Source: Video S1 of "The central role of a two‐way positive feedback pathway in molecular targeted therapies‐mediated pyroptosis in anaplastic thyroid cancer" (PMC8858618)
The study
The authors treat human anaplastic thyroid carcinoma cell lines (CAL-62 and C-643) with apatinib, an inhibitor of the receptor VEGFR2, and melittin, a water-soluble peptide from bee venom, alone or together, and examine how the cells respond.

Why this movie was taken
It accompanies the still phase-contrast images of cell morphology after treatment. It is a single panel of live CAL-62 cells in culture, given both drugs. The images are greyscale transmitted light, with no fluorescent marker or dye visible. The still images used 20 µM apatinib and 4 µg/ml melittin; the same doses are likely here but are not stated for the movie. The printed clock runs from 00:00:00 to 03:10:00, read here as hours:minutes:seconds. There is no scale bar, and no untreated or single-drug control in this file.

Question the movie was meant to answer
Does the shape or appearance of CAL-62 cells change after the two drugs are given together, and if so how and when?

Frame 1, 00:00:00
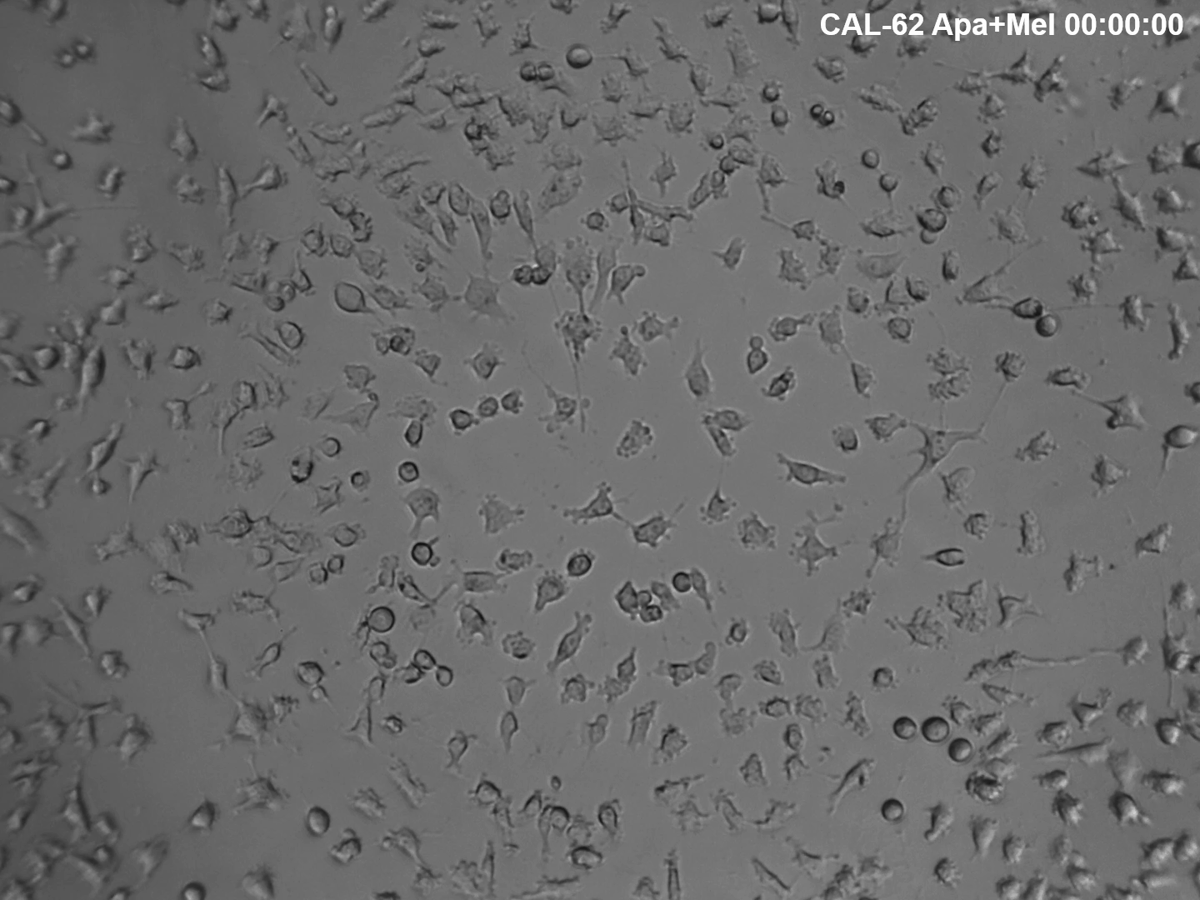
CAL-62 cells are dedifferentiated thyroid carcinoma cells that have lost the follicular epithelium's organisation and grow as loosely connected, motile individuals. Their shape depends on actin protrusion and substrate adhesion, and on an intact plasma membrane whose ion pumps hold cell volume steady. The two drugs could strike different parts of this system: apatinib blocks VEGFR2 kinase signalling, which supports survival and growth, while melittin is an amphipathic peptide that inserts into lipid bilayers and, at sufficient dose, permeabilises them. The experiment asks whether the pair changes cell form. Shrinkage with fragmentation would suggest apoptosis, whereas swelling and loss of contents would suggest lytic death.

At clock zero most cells are still attached and polarised or spread, as spindles, stellate cells and cells with ruffled, knobbly margins. Some keep long, thin processes that reach neighbours, so adhesion and cytoskeletal tension persist. A minority are smooth spheres, including a small group low in the close-up; these could be mitotic, poorly attached or already injured, and one frame cannot separate these. The irregular margins may be ordinary ruffling or early drug-induced retraction. The interval between drug addition and clock zero is not stated, so this is not necessarily an untreated baseline.

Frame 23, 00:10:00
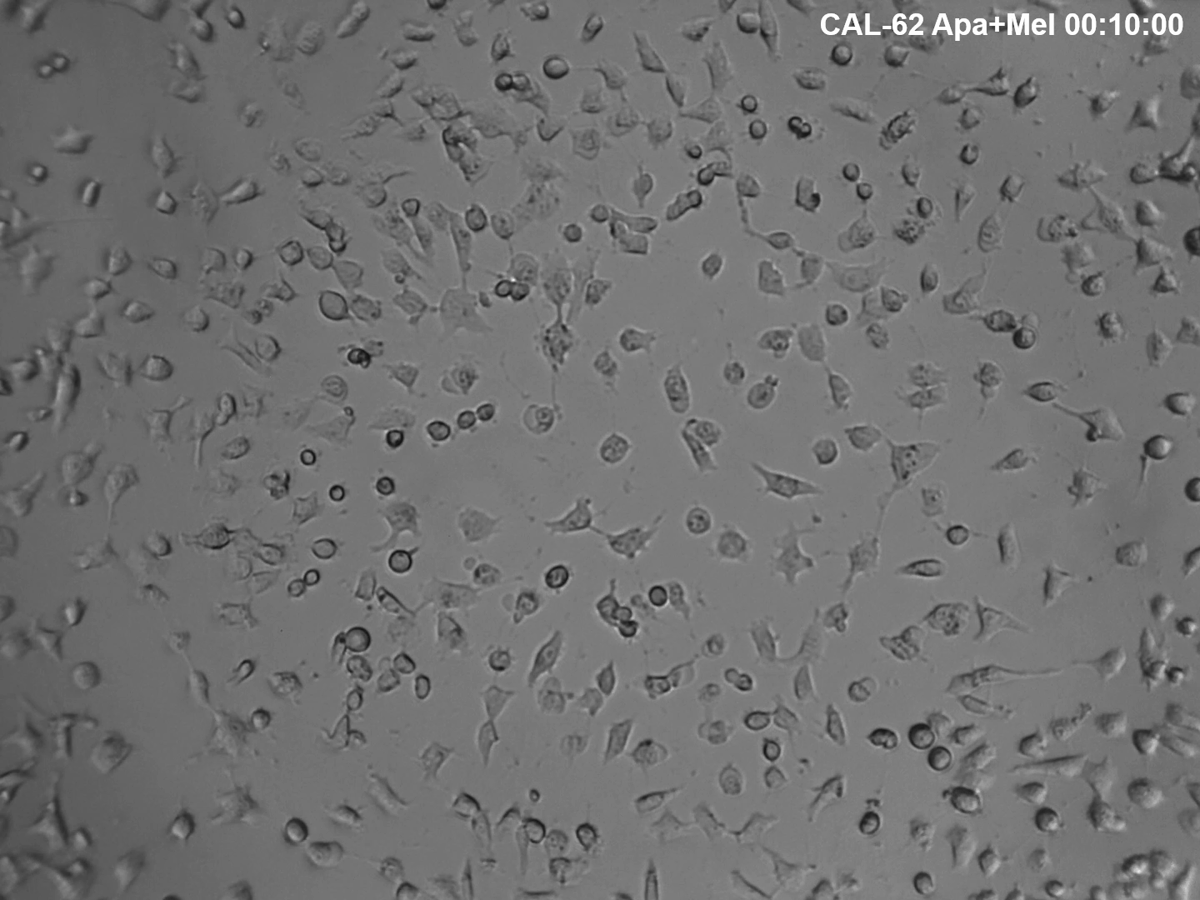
The cells have reorganised their surfaces within ten minutes, and some are already losing control of their volume. Most knobbly, spiky outlines have become smooth ovals, polygons or discs, and nuclei and granules show more clearly inside many of them. A few cells have put out a clear, thin-walled bulge beside granular contents. The large stellate cell has lost its long arm toward an upper neighbour while its body broadened into a triangular sheet, and that neighbour has rounded up with a bulge beneath it. Of 45 well-isolated cells, 14 lost more than 15% of their outline area and only 7 gained that much, so smoothing is not simply spreading. Other cells keep their tethers, so adhesion has not failed everywhere.

One explanation is that melittin lets ions and water in, so swelling unfolds the surface folds and lifts membrane into bulges. In gastric and colorectal cancer lines, melittin at 20 µg/ml caused swelling and blebbing within about a minute, then shrinkage (PMC6797111). Recovery from handling could also smooth the margins, but explains clear bulges and shrinkage less well, and there is no control. Speed alone decides little, because the time of drug addition is unknown. Widespread apoptotic fragmentation is not evident.

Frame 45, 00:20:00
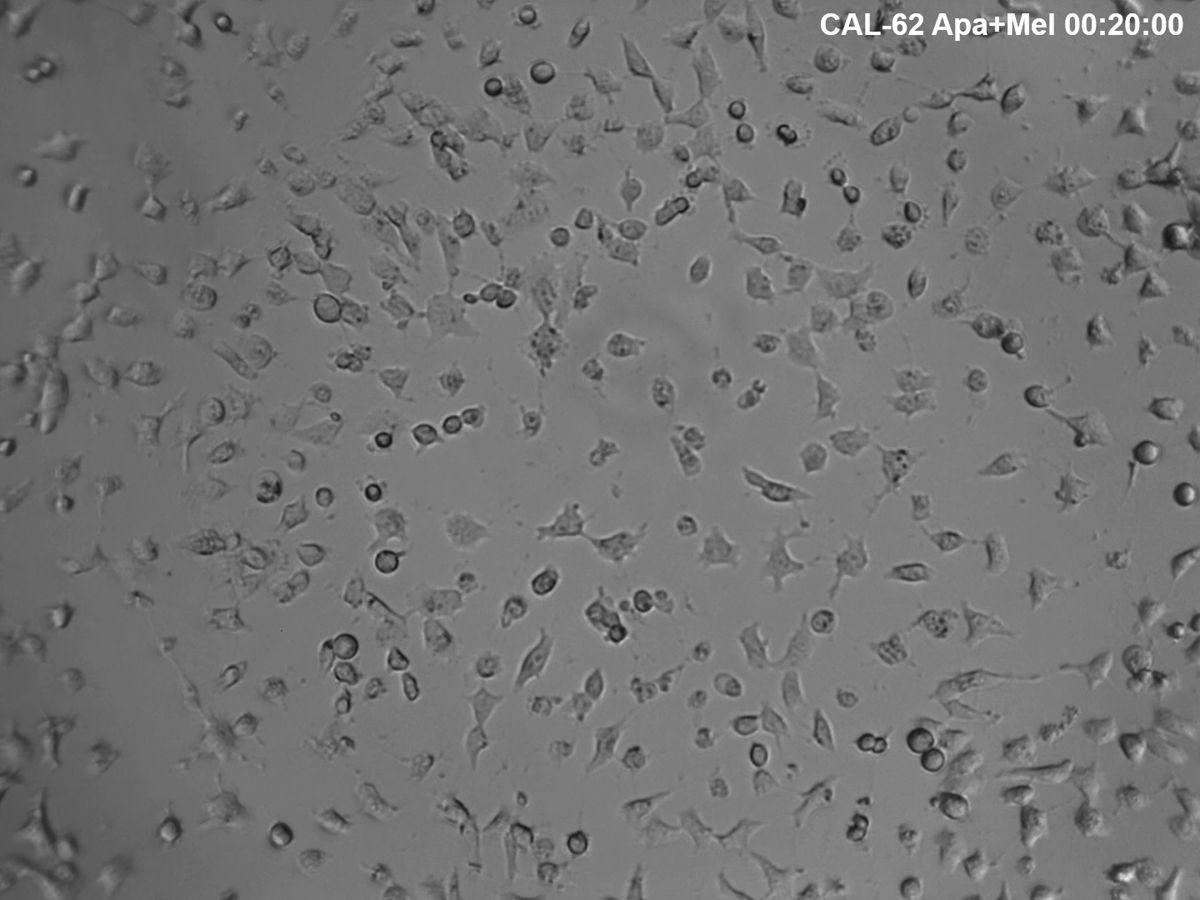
The first CAL-62 cells are now collapsing, so the smooth, widened shapes and clear bulges seen at ten minutes were not a recovery. Several smooth discs, and cells that had carried a clear bulge, have become small, granular bodies. An elongated cell in the close-up has drawn into a compact, mottled body. Of 45 well-isolated cells, 17 lost more than 15% of their outline area in these ten minutes and only 2 gained it. The triangular cell has lost breadth and its tail has shortened, leaving dark granules crowded inside. A few small, dense cells carry beaded fringes, which could be blebs, shed vesicles or remnants of retraction fibres.

The response is uneven: one spindle has rounded up while still tethered to its neighbour, another cell has widened into a disc with a clear nucleus, and other pairs keep their bridges. Two of the smooth spheres present at the start have pinched into paired lobes, which looks like mitotic cells dividing, although blebbing could imitate it. Loss of water and cytosol after swelling would explain the shrunken bodies. Calcium-driven actomyosin contraction could also shrink cells, and neither is measured. The loss of bulges and smooth outlines fits swelling followed by leakage better than re-spreading.

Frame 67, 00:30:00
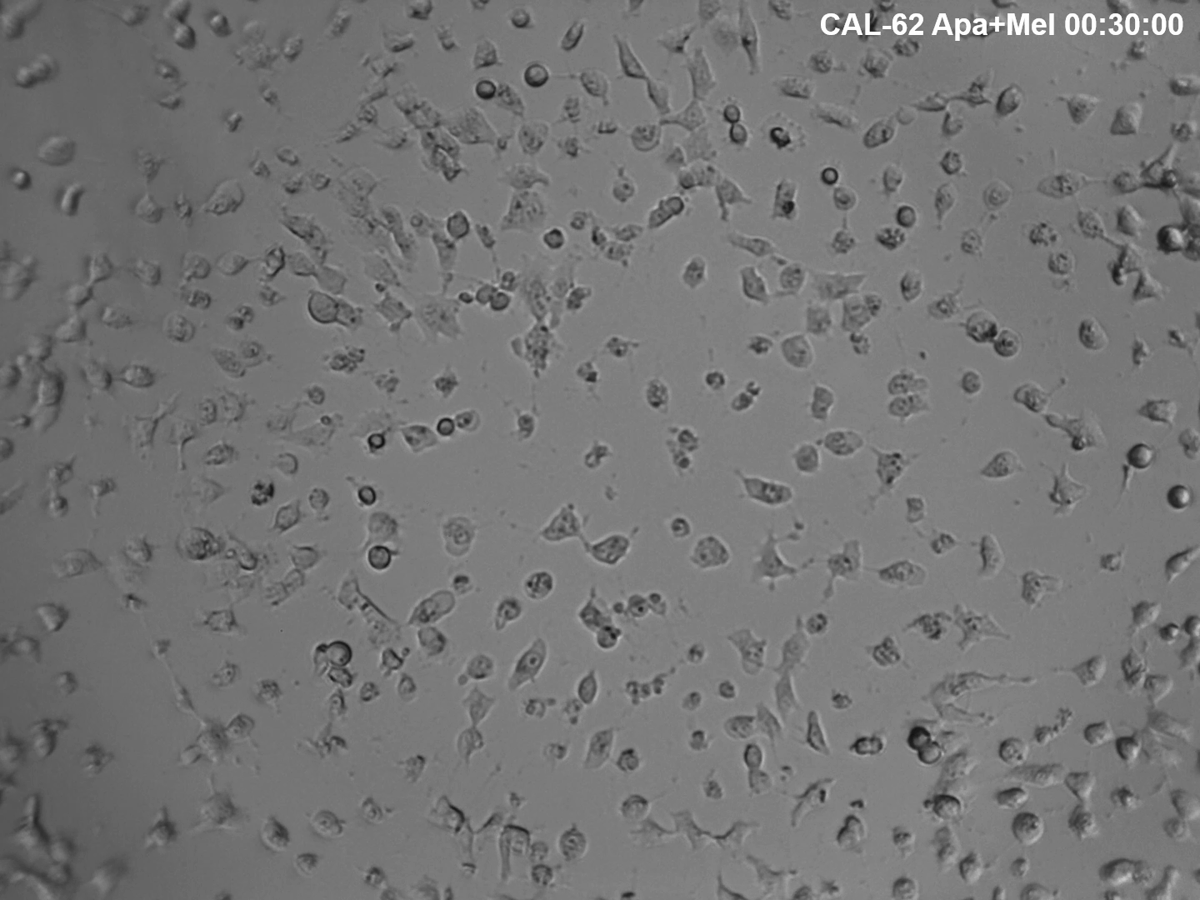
A further set of CAL-62 cells has now become smooth and filled-out, probably because they are taking up water through leaky membranes. These are mostly cells that were still spread or spindle-shaped at twenty minutes: a narrow spindle has widened into an oval, and several flat, spiky cells have become discs or ovals with a clear outline, with dark granules and nuclei standing out inside. The cells that had already shrunk have not refilled; of 17 well-isolated cells that lost area in the previous ten minutes, only one regained it. Swelling and collapse are therefore running side by side in different cells.

Some formerly dense, refractile spheres, including one tethered to a wedge-shaped cell, have turned paler and granular, as if their cytoplasm were being diluted or lost. Nearby stellate cells and two dense spheres look much the same, so focus alone cannot explain the change. Two small dense cells have lost their beaded fringes and become smooth spheres, which fits blebs being reabsorbed or merging, though shedding is possible. Many cells remain attached, and permeability is not measured here, so membrane rupture is unproven.

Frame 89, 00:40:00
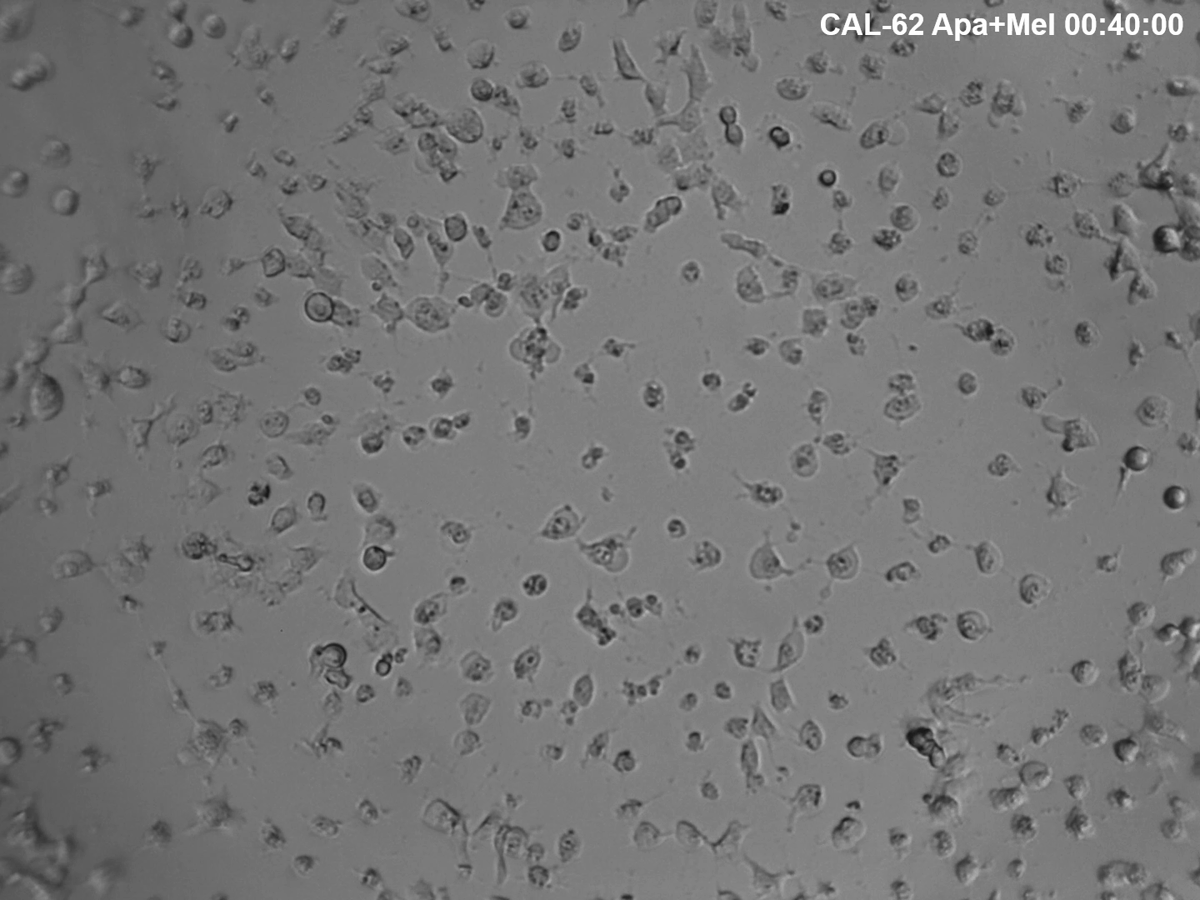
The cells are following a staggered sequence: they round up and swell, then collapse. Stellate and polygonal cells that were still spread at thirty minutes have become smooth domes or discs with a clear nuclear outline, and some keep their tethers. Meanwhile, several cells that were already smooth ovals have shrunk into small, dark, granular bodies, as the teardrop-shaped cell and the third member of the tethered row have done. About four in ten of the cells that can be traced to the end have now reached the compact form they will keep.

Water entry through melittin-damaged membrane could unfold the surface, with leakage of cytosol then shrinking the cell around its nucleus and organelles. Several more refractile spheres have turned pale and granular, which fits loss of dense cytoplasm, although re-flattening after rounding is possible. Two spheres and a broad stellate cell beside them have barely changed, so susceptibility or timing varies. Leakage itself is not measured.

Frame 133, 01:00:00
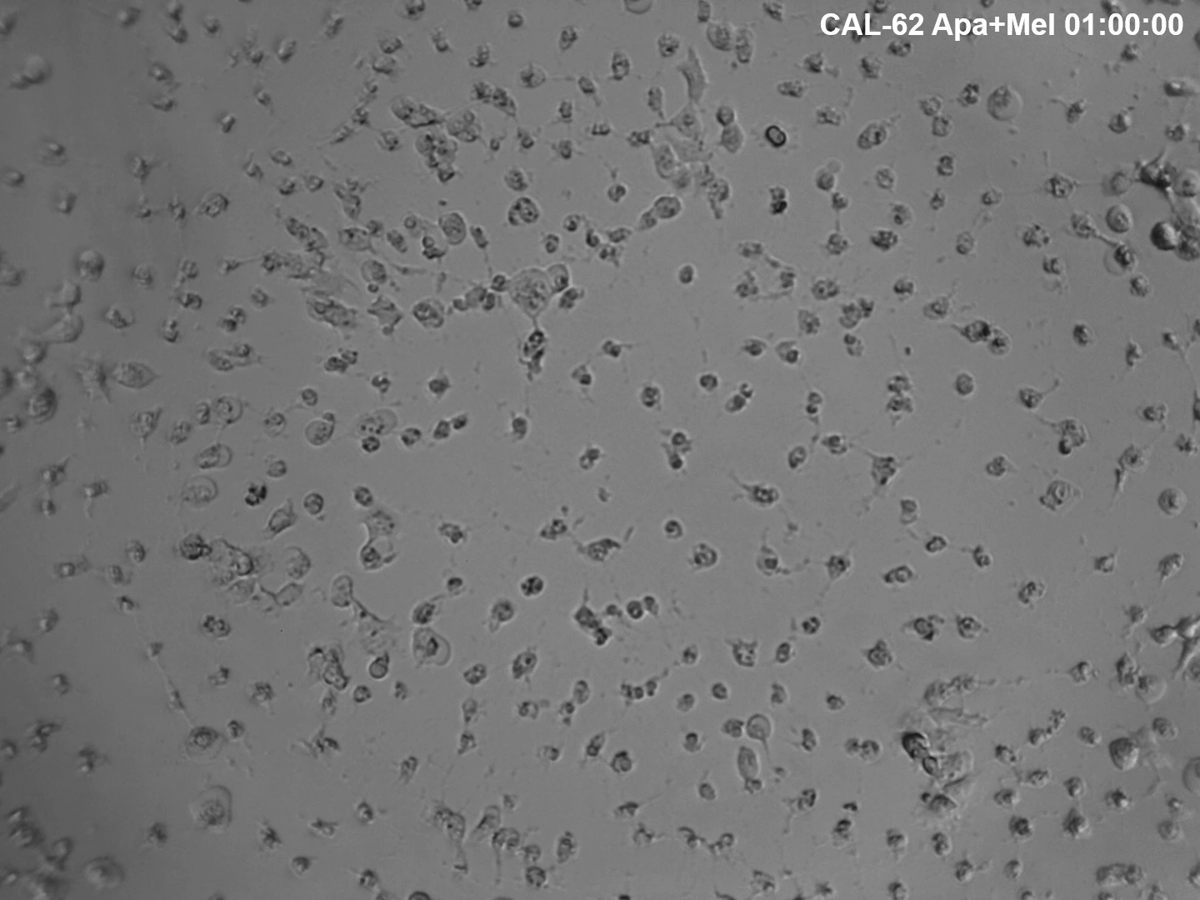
The CAL-62 cells are completing the swell-then-collapse sequence, so collapse now looks like an end state. In the close-up, a spread spindle becomes a smooth disc by fifty minutes and a small granular remnant by sixty; the lower cell of a stacked pair follows the same course. Both discs joined by a thin bridge have also collapsed, yet fine threads persist, so attachment outlasts cell volume. Cells that had already collapsed barely change, suggesting they can no longer re-spread.

The two dense spheres I called unresponsive were only late: both have turned pale, one still trailing its tail. New swollen discs appear elsewhere, while a few dense cells persist, so timing still varies. Rapid swelling without widespread fragmentation favours lytic injury, probably through melittin pores, over classical apoptosis. Loss of swollen membrane and cytosol would explain the shrunken remnants, but rupture is not directly resolved and apatinib's contribution cannot be separated.

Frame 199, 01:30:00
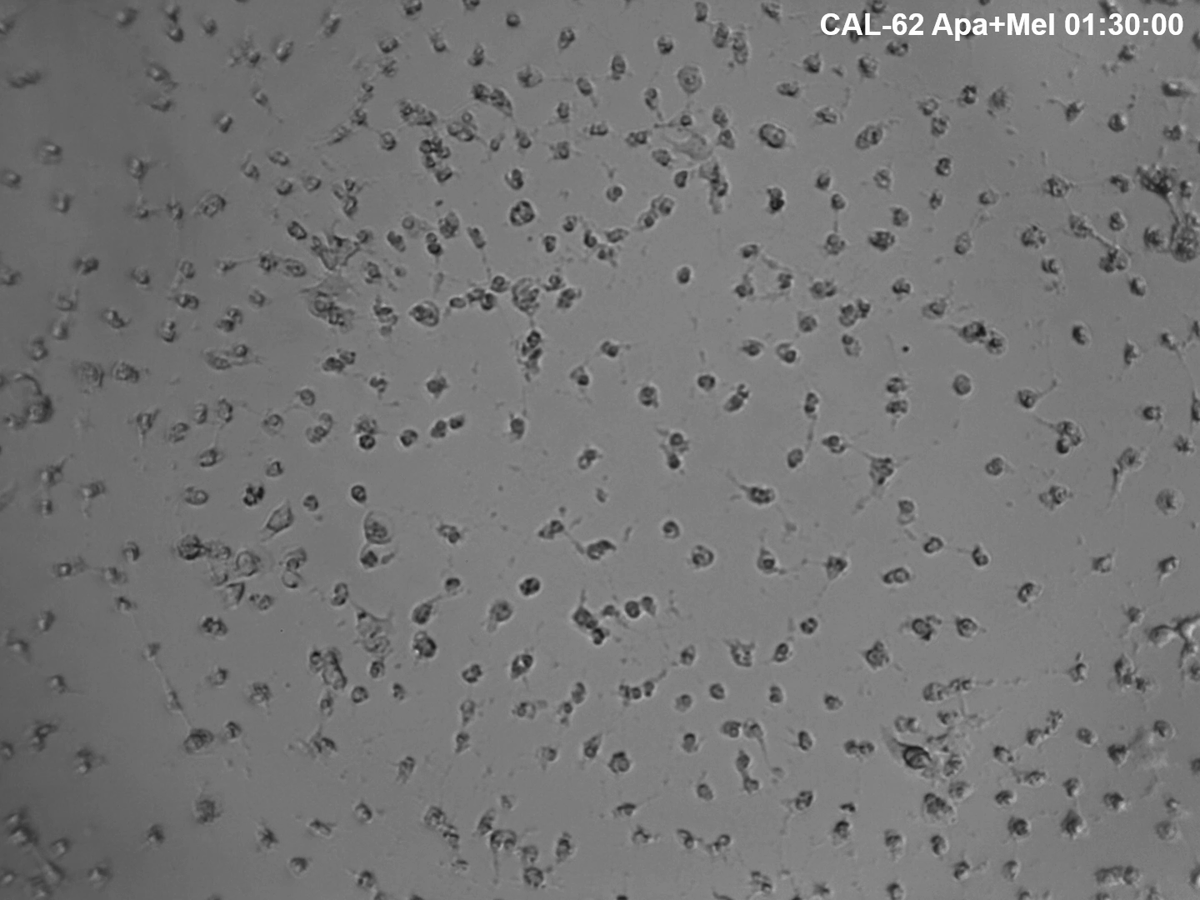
The late-responding CAL-62 cells, many of them in clusters, are now ballooning and deflating. The upper cell of a joined pair puts out clear bulges by seventy minutes. By eighty it has become a large, thin-walled sphere with its granular body pushed to one side. By ninety the sphere has narrowed by about a quarter, with a pale rim still around the granular contents. Two cells in the lower cluster go faster: they are thin-walled balloons at eighty minutes and small remnants at ninety. The large spheres at the culture's edges are mostly lost too.

A clear balloon beside compact contents suggests that the plasma membrane has detached from the cortex and filled with water while organelles stayed behind. Collapse within ten minutes suits rupture, whereas partial deflation also allows slower leakage; the tear itself is unseen. Melittin pores could do this; so could gasdermin pores, which produce similar ballooning in pyroptosis, and transmitted light cannot separate them.

Cells that collapsed earlier barely change and keep their threads, while one angular cell remains spread. The most crowded areas are reaching their final form later than sparse ones, so crowding may delay the response, but drug access and cell state are untested.

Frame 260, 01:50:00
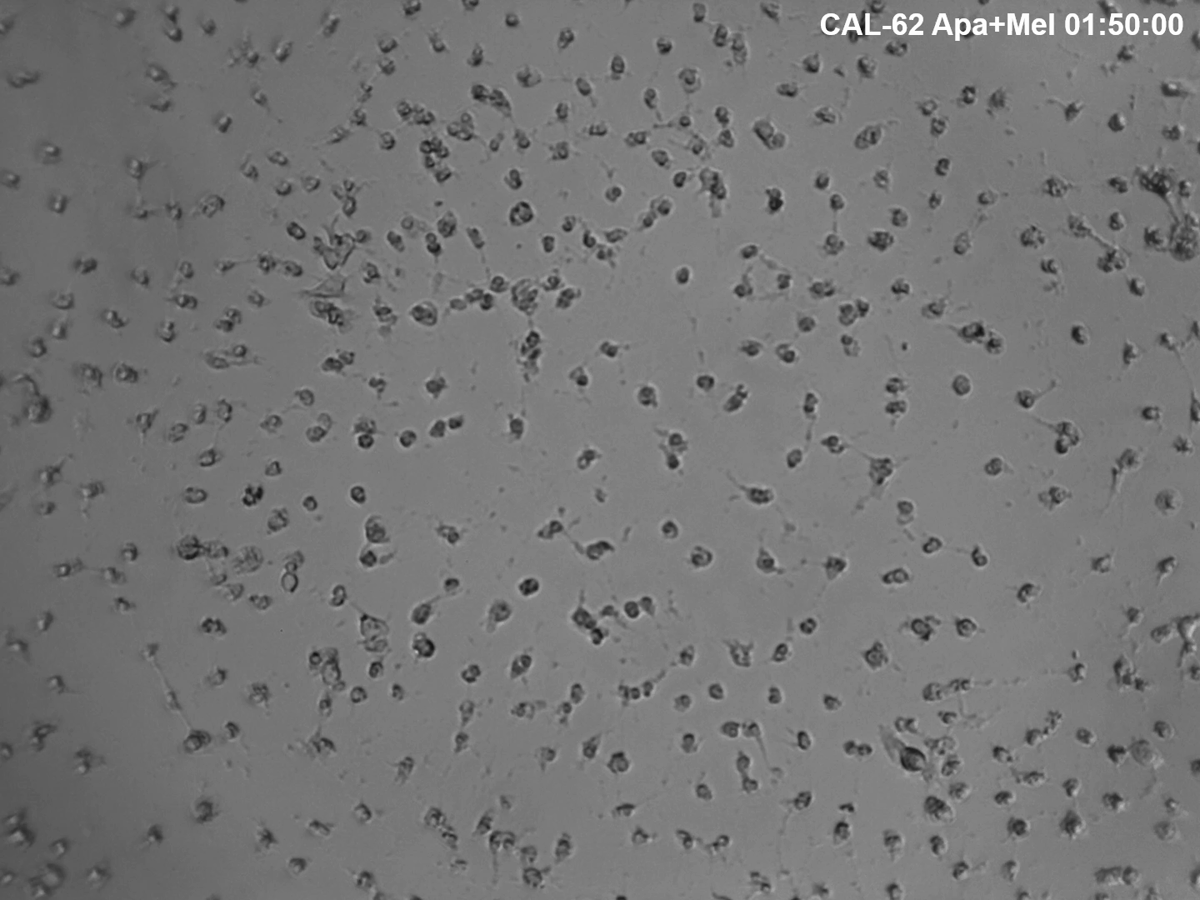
The CAL-62 population is running out of intact cells, and the few still changing are late responders. An angular cell that was still spread beside a cluster at ninety minutes is now a small granular remnant. A broad, flat cell in the upper group has also gone, leaving only compact bodies, and a dense, refractile cell beside that group has enlarged and become paler and two-lobed. At the culture's edge, a flat cell becomes angular by 100 minutes and a smooth, pale disc by 110, repeating the earlier step from spread to swollen. Remaining spread therefore did not protect these cells; it may only mark where injury comes late.

Most other cells hold the same outline and position, with their threads intact and no new protrusions. This stillness fits cells that have lost the ion gradients and ATP needed for actin-driven motility, while residual cytoskeleton and adhesions hold the remnants in place. Neither loss is measured. A dense, rounded body beside an elongated, flat cell persists near the lower cluster, but viability cannot be judged from shape.

